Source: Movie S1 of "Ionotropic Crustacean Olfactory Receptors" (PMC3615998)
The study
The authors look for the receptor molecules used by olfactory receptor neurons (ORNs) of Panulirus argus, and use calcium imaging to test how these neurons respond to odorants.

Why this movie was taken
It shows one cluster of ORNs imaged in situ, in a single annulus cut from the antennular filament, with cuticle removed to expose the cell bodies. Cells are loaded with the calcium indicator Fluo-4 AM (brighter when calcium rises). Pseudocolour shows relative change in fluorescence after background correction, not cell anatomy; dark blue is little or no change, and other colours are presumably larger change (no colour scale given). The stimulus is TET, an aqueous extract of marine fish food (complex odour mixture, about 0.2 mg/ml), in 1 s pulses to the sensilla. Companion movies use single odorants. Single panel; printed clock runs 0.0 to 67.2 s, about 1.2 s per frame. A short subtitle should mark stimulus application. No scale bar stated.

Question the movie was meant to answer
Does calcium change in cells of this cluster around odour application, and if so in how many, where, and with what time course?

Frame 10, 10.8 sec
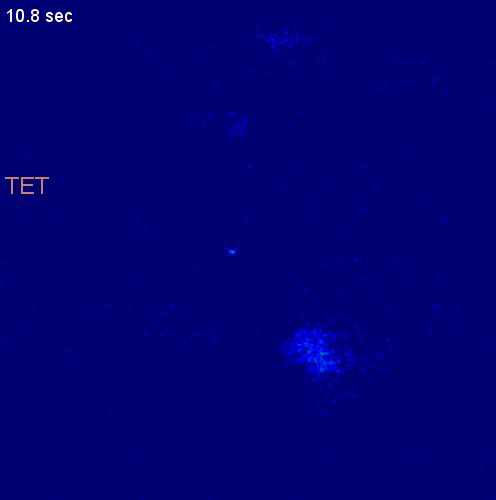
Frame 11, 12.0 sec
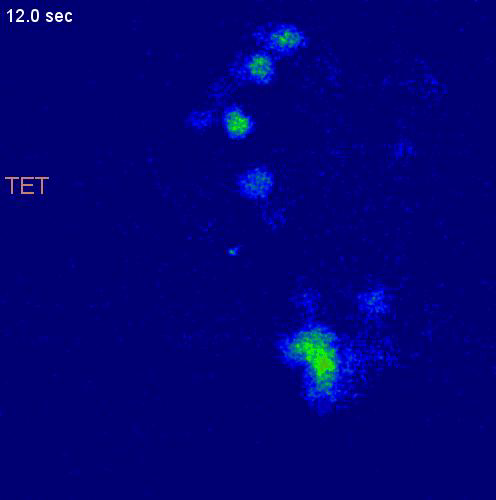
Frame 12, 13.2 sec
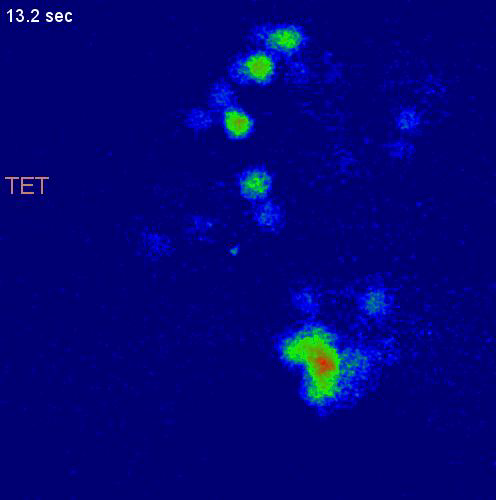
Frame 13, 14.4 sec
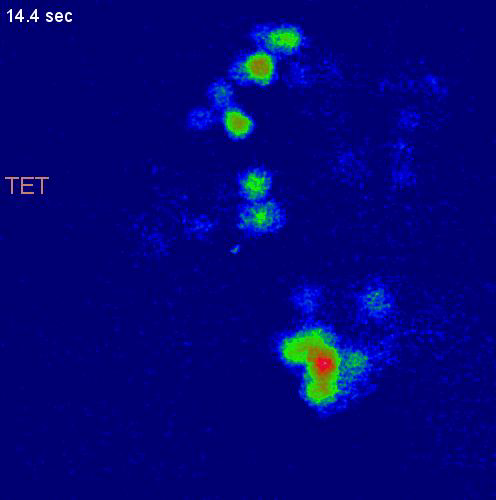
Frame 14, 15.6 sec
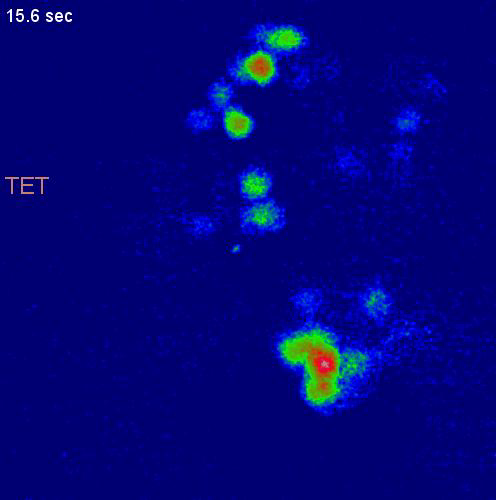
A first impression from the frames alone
Neurons sharing an odour pulse differ greatly in response persistence. Seen: the compact soma is among the first to rise (10.8 s), peaks near 14.4 s and is almost lost by 25 s. The second upper soma appears one frame later, peaks near 19 s, remains the strongest upper signal past 45 s and is still slightly raised at 67.2 s. Its later decline through the same signal range is also slower. Inference: phasic and persistent receptor neurons may coexist, so the cluster could signal both odour arrival and odour history. Different calcium clearance, dye loading or sensitivity to lingering odour could give the same pattern.

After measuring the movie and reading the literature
Smell neurons stay active for different times
After the same one-second food-odour pulse, calcium in one lobster smell neuron is nearly gone about 15 s later while in another it lasts nearly a minute, a spread the paper's own heat map already plots, and whether this marks two kinds of neuron is untested.

The observation is right. After one food-odour pulse the compact soma starts to rise at 10.8 s, is on its plateau by 14.4 s and has lost 90% by 25.2 s. The second upper soma is flat at 10.8 s, peaks at 19.2 s, passes half its peak at 46.8 s and is still slightly raised at the end. Falling through the same colour range, 300 to 100 units, takes 3.6 s in one and 12.0 s in the other, so the colour scale does not create the difference. Over 19 responding spots, half-fall ranges from 9.6 to 51.6 s after the nominal pulse time and is only weakly related to peak (rho 0.38, p 0.11). One frame is a misplaced duplicate, without effect.

The interpretation is only partly supported, and its decisive tests are missing: no spikes, no measured clearance, no washout tracer, and food odour was given once. The companion movies give a partial test on the same cluster. The compact soma is brief on all three arginine pulses, although its peak is 3 to 8 times smaller than with food odour, so its brevity looks like a property of that cell or of its calcium handling. Three of five cells matched between odours last longer with arginine, but all three also respond more strongly to it, and change in duration goes with change in peak (rho 0.6 to 0.9, n = 5). Only the left soma differs at equal peak: 32.4 s for food odour and 18.0 s for arginine. Even there one matched-range measure agrees between odours (12.0 and 10.8 s) while another does not (20.4 and 10.8 s). Only 2 of 10 cell pairs reverse order on all three pulses, both involving this cell.

I therefore conclude that response duration is heterogeneous between these cells and also rises with drive. Two fixed classes are neither shown nor excluded. That the long tail is continued firing, or a record of odour history, is inference.

The source paper already plots this. Matching positions to Fig. 6A makes the compact, left, upper and middle somata ORNs 2, 3, 5 and 10; in Fig. 6B row 2 is a thin bar, rows 3 and 5 have tails, and rows 4 and 10 are short for food odour and long for arginine. The passages read do not discuss duration, and the supplements concern sequences. A year earlier the same laboratory reported tonic, phaso-tonic and bursting lobster neurons with matching calcium signals (PMC3325939), and odour-dependent termination within one receptor is known in flies (PMC4735300). Little is left as new. A test would record spikes and calcium in one cell for both odours at matched peak.

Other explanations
1. Two fixed cell types, brief and persistent (about 15%). For: ORN2 brief on 4 of 4 TET and arginine pulses; arginine rank order is fairly stable between pulses (tau 0.6-0.8, n=5, not significant); PMC3325939 calls the dynamics inherent. Against: rank order between TET and arginine is weak (tau 0.2-0.6, n=5, not significant) and 2 of 10 cell pairs reverse on all three pulses, both involving ORN3.

2. Clearance or dye load alone (about 15%). For: unequal decay over one range; neither was measured. In the middle soma, 300 to 100 takes 9.6 s for both TET and arginine pulse 3, as a fixed decay would give. Against: ORN3's changed half-fall at equal peak, which is equivocal.

3. Lingering odour (about 5% as sole cause). No dye tracer. Cells of one cluster serve one sensillum (established), yet some end at once; higher sensitivity to residue could still contribute.

4. Indicator or display saturation (about 5%). For: the upper soma enters the top colours, and long arginine responses are strong. Against: low-range decay still differs, and a dim cell is slow. Equal display gain between movies is stated for the stacks but not verifiable.

5. Overlap of neighbours. Real for the upper soma between odours (centre x about 260 in TET, about 250 in arginine), so it was dropped from cross-odour counts. It does not explain the TET pair.

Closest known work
Nearest: PMC3325939 (opened). Same laboratory and preparation, a year earlier: tonic (about 55%), phaso-tonic (about 39%), inhibitory (about 6%) and bursting ORNs; spikes and calcium recorded together; dynamics called inherent and tied to receptor current. It covers response-pattern heterogeneity. It differs in that a word search for outlast, sustained or recover found nothing on tails of tens of seconds, and in the parts read odour changes polarity within a cell, not duration.
PMC4735300 (opened in part): Drosophila receptor Or42b gives prolonged responses (nearly 220 s to methyl propionate) to some odorants only, with residual odour argued against. Different animal and spikes recorded.
PMC12991211 (opened in part): juvenile lobster ORNs, tonic and bursting as in adults.
PMC3499765 (not opened; abstract opening): dynamics of fly sensory neurons depend on receptor type.
Ukhanov 2011 (Cell Calcium) is cited by the source and was not read.
Left as new: at most the odour-linked duration change within single lobster cells, unremarked in Fig. 6B and confounded with amplitude.

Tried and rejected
Display threshold or clipping as the cause of the TET pair: rejected by decay within one range. Frame splice: real (31 equals 34) but harmless. Motion: about 4 px, too small. The upper soma as a same-cell comparison across odours: rejected, two neighbours overlap. My earlier claim that cells generally swap kinetic rank between odours: narrowed after a check, since 2 of 10 pairs reverse consistently and duration changes go with peak changes. Label detection failed in a check and was corrected in a check. The cell near (257,215), which flares repeatedly, was left out as probably bursting.

